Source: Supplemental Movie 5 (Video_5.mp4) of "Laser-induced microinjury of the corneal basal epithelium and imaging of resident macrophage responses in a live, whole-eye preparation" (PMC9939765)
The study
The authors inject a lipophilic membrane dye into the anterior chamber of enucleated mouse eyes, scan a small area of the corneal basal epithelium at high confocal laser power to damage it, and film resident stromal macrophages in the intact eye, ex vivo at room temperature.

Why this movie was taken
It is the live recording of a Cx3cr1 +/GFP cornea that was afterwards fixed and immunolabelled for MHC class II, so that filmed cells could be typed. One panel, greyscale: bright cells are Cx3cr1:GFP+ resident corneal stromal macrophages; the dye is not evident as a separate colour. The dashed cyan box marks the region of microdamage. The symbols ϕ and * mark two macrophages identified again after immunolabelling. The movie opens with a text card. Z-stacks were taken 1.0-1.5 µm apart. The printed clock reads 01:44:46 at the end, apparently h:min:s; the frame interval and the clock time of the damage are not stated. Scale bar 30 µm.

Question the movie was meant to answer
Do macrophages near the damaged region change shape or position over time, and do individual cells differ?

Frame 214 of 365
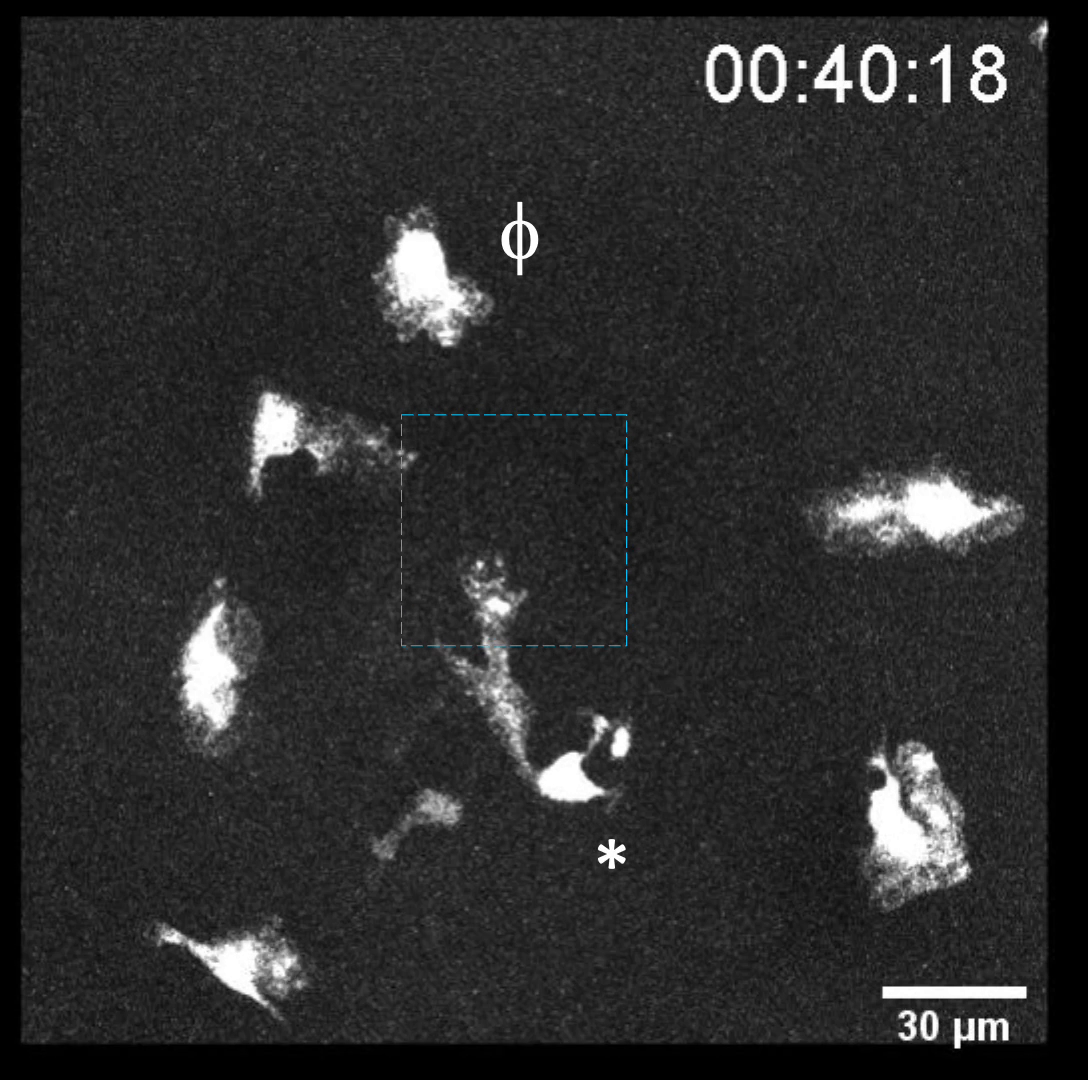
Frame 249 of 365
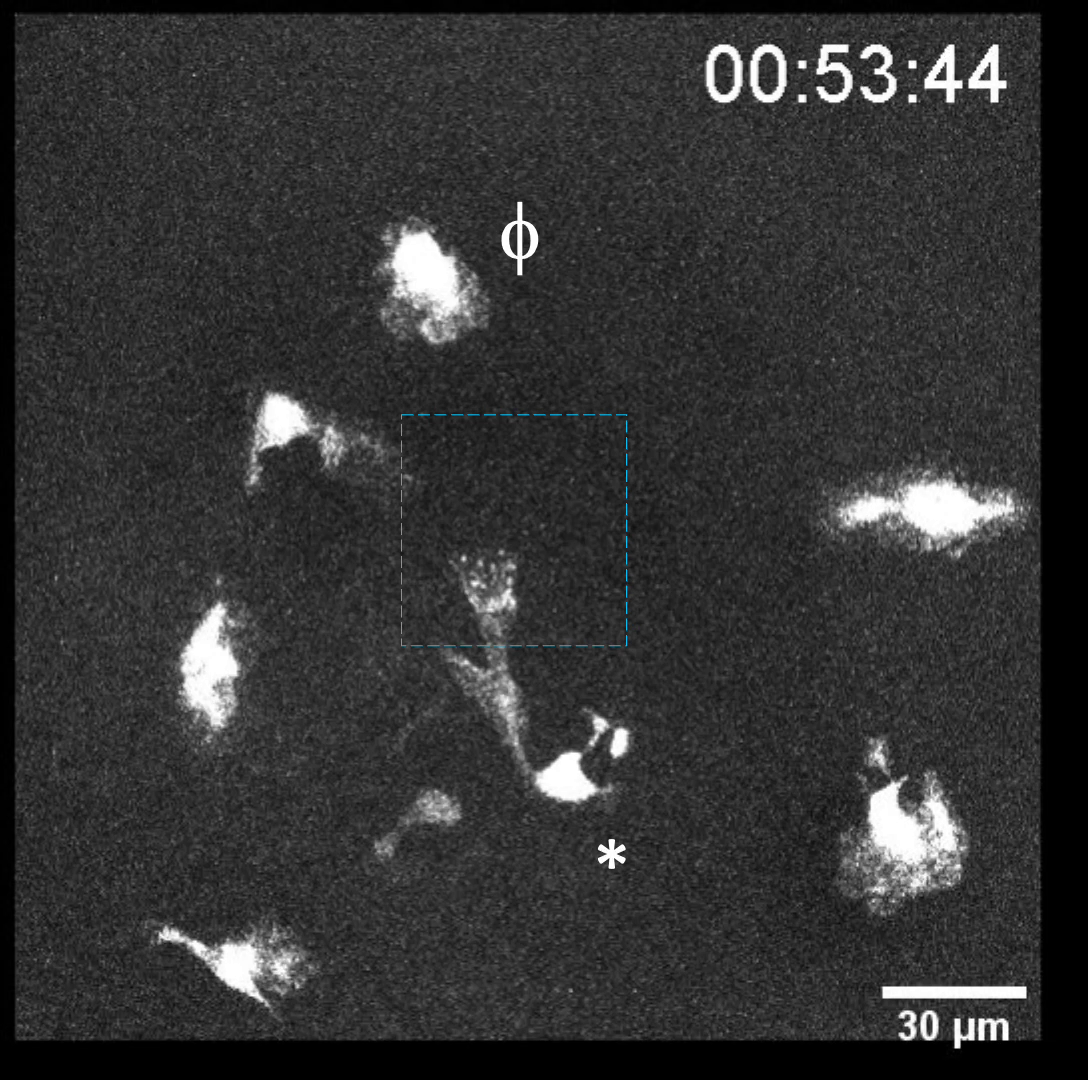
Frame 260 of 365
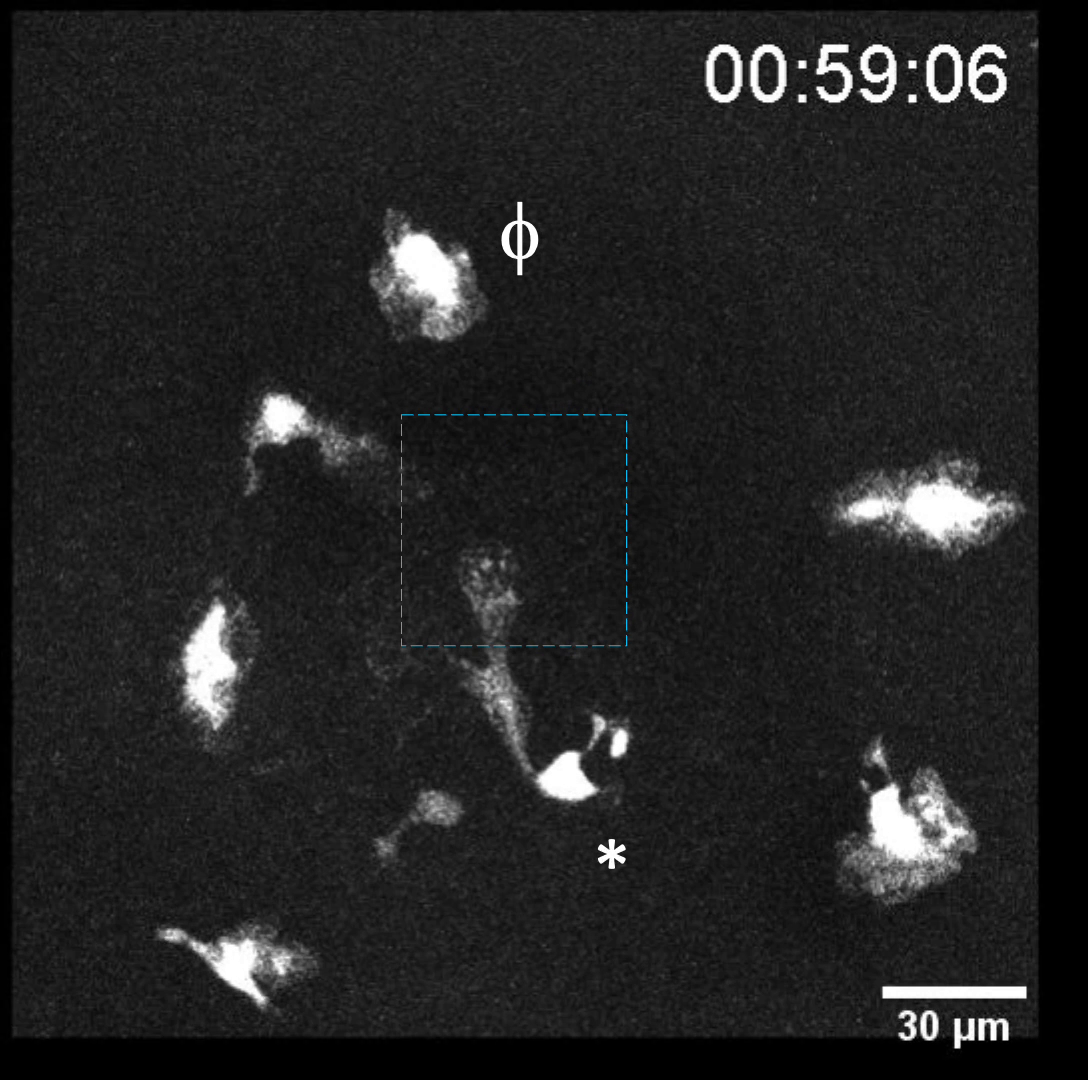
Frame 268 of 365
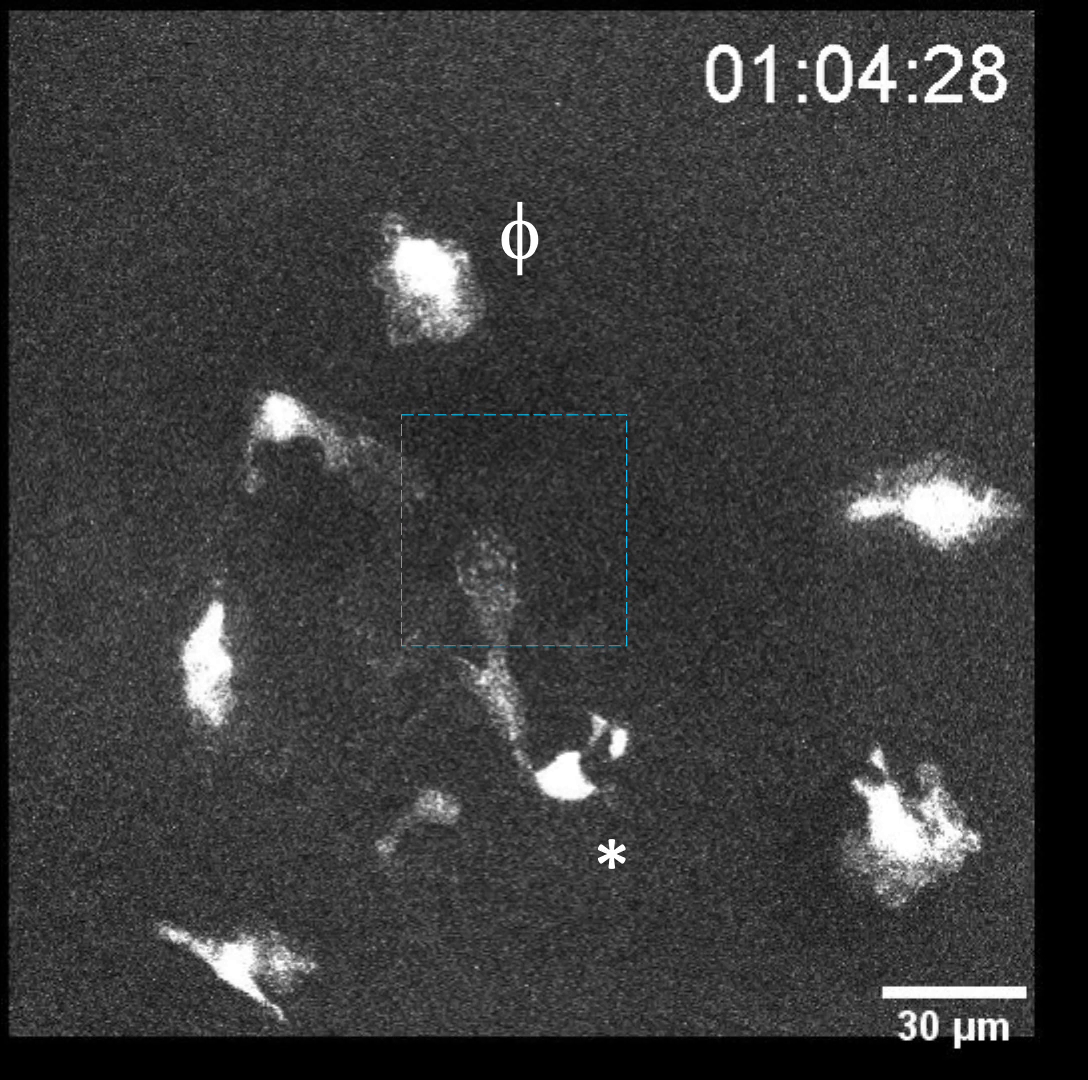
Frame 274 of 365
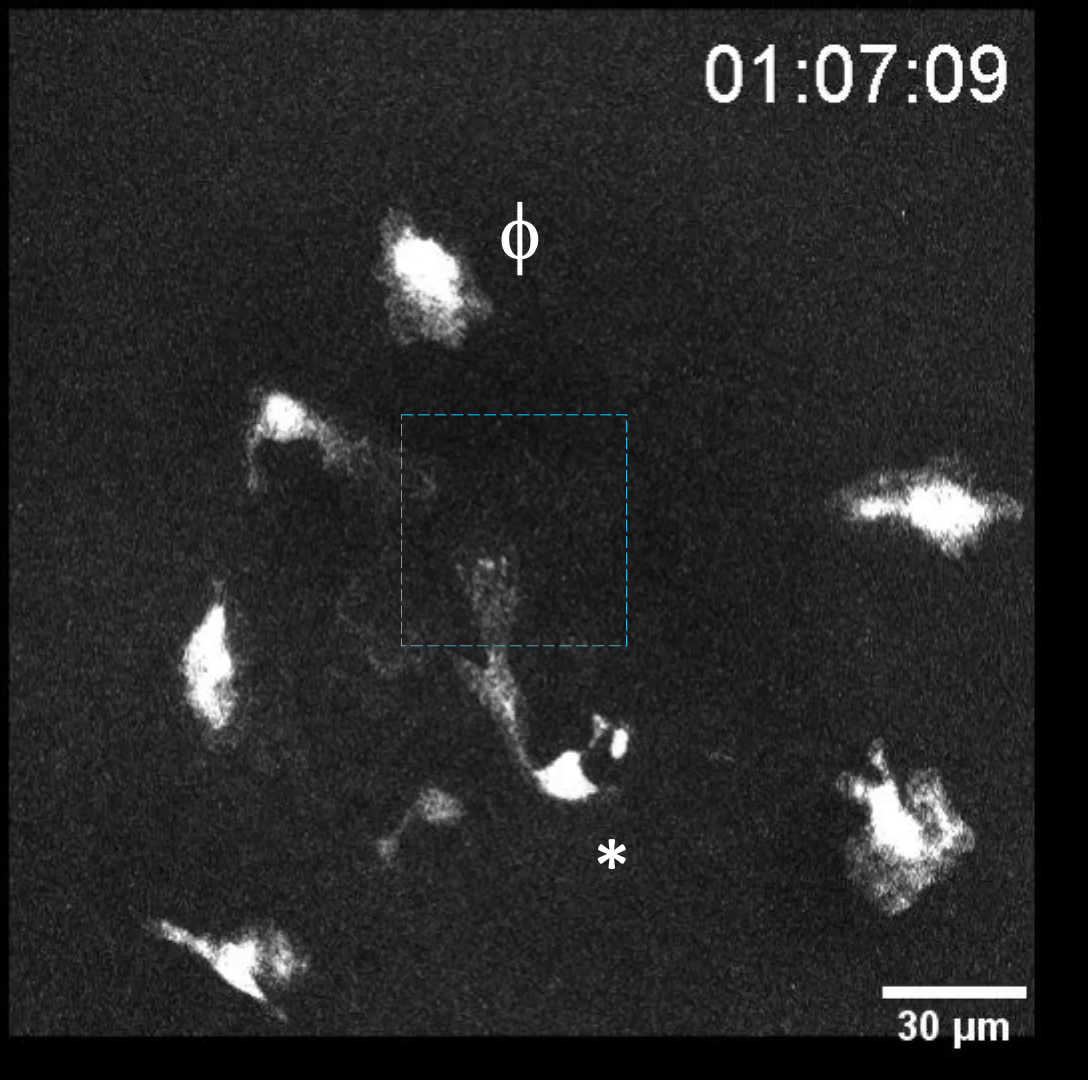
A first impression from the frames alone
Array of bright dots in the * head: possible vertical protrusions seen end-on. Seen: once the tip is inside the box, its head holds several separate bright dots (clearest from about 32 to 59 min). A pair then stays about 17-18 µm inside the box while the outer margin moves several µm. The thick arms of other cells do not show such an array. Inference: besides folds or engulfed debris, the dots could be short processes pointing along the optical axis, for example through the basement membrane into the damaged epithelium. In a projected view these would look like dots and would stay put while the surrounding sheet ruffles. That would also explain why lateral advance stalls here. Known: in other barrier tissues, mononuclear phagocytes can send processes between epithelial cells.

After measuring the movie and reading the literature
Recurring bright dots in a macrophage's wound-facing tip
In one filmed corneal macrophage, the fan-shaped tip pushed under damaged epithelium shows several sharp bright spots, three of which keep reappearing at the same places for 27 to 75 minutes, but the flattened movie cannot tell whether they are upward-pointing spikes or just thick folds in the sheet.

The test that would decide this cannot be run: the movie is flattened, the z-stacks are not available, and the printed side views do not resolve the dots. The vertical-protrusion reading is therefore untested, and what follows concerns one head of one cell.

After laser damage to the corneal epithelium, the starred macrophage pushes an arm into the damaged area and its tip opens into a small fan. The first reader saw bright dots there and asked whether they were processes pointing up through the basement membrane, seen end-on.

The dots are real. None are detected in that area before the arm arrives, and seven to fourteen peaks per time point, base and neck included, between 21 and 65 min. In the distal head, 49 of 90 recur within 0.85 µm at the next time point, against 6% for shifted sets; 10 of 52 recur after 21 min, against 6%. One site is detected in 20 of 29 time points from 27 to 102 min. The reader's pair also recurs, 17.3 µm inside the box, but only just above chance occupancy. Gaps mean that we cannot say one structure persisted.

Several measurements go against anything special. Dot density in the head is ordinary; only sharp dots are enriched, partly because the sheet is thin. The head is more stable than other regions only from one time point to the next; after 11 or 21 min its stalk, the dim cell and the cell at left do as well. The other damage field (Movies 3 and 4) shows beads, ribs and a ring network but no dot array by eye. In the fixed cornea the head has only a few puncta while a macrophage well outside the damage has a punctate fringe. The paper reports an apparently intact basement membrane, in other specimens.

The simplest account is folds and thick ribs in a thin sheet that has slowed; many dots lie on or at the ends of ribs by eye. What this does not explain well is the one site that recurs for 75 min. Adhesion points, vertical processes or engulfed material remain possible. Debris is less likely because dots do not travel, and cytosolic GFP should leave dark holes around cargo (established knowledge).

The paper reports the plateau but not the dots. The nearest paper opened shows macrophages breaching basement membrane in fish skin, with electron microscopy. What is left as new is a description of recurring dots in one cell. Side views of the authors' stacks would settle it.

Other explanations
1. Vertical protrusions toward or through the basement membrane (about 10%). For: recurring sites; responding cells lie at the epithelium-stroma border in fixed X-Z; in Movie 3 a process becomes a ring network. Against: the paper reports an apparently intact basement membrane by TEM (other specimens); no spikes are resolved in the printed X-Z; no array in the other damage field; green-red alignment in Movie 3 was weak (r 0.19-0.32 at zero shift, higher at a non-zero shift in frame 238) and the red channel carries an imprint of green cells. 
2. Adhesions such as podosomes, without crossing (about 12%). For: fixed sites. Against: no actin label; site recurrence outlasts usual podosome lifetimes (from memory). 
3. Engulfed debris, dye or autofluorescent endosomes (about 10%). For: damaged cells take up dye and it is not shown separately. Against: no travel along the process; cytosolic GFP should show dark holes around cargo (established knowledge); few bright spots in the box outside the head. 
4. Noise, drift, hot pixels or compression (about 3%). Against: absence before arrival, shifted nulls and drift <=0.3 px.

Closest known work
Nearest opened: PMC6581915 (passages): zebrafish neutrophils and macrophages breach the basement membrane zone under pre-neoplastic skin cells by proteolysis or through 1-4 µm holes, shown by CLEM. Same: macrophages at an epithelial basement membrane. Differs: crossing cells, fish skin, real depth evidence. 
PMC9939765 (opened, source): same cell, extension and plateau. What is left as new is only the description of recurring dots in one head. 
Abstracts only: PMC4961461 (dermal macrophages extend protrusions across endothelial junctions); PMC5090364 (round corneal dendritic cells penetrate the basement membrane into the stroma); PMC6858452 and PMC9253342 (podosome protrusion). Uderhardt 2019 (macrophage cloaking) was seen only as a citation.

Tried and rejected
Noise and drift rejected. Spots present before arrival rejected. 'The head's dots are uniquely stable' rejected: true only at the shortest lag. Green-red cross-correlation in Movie 3 was inconclusive. Recurrence in Movies 3/4 (0.4-0.7 near damage, 0.15-0.2 in the far cell) is not used: near-damage regions include static box dashes or arrows. Fading as depth evidence rejected: the head signal fell about 70% from 32 min to the end while the saturated * soma fell about 11%, but the upper-left cell also fell by more than half, so tilt, focus and GFP loss are not separated.

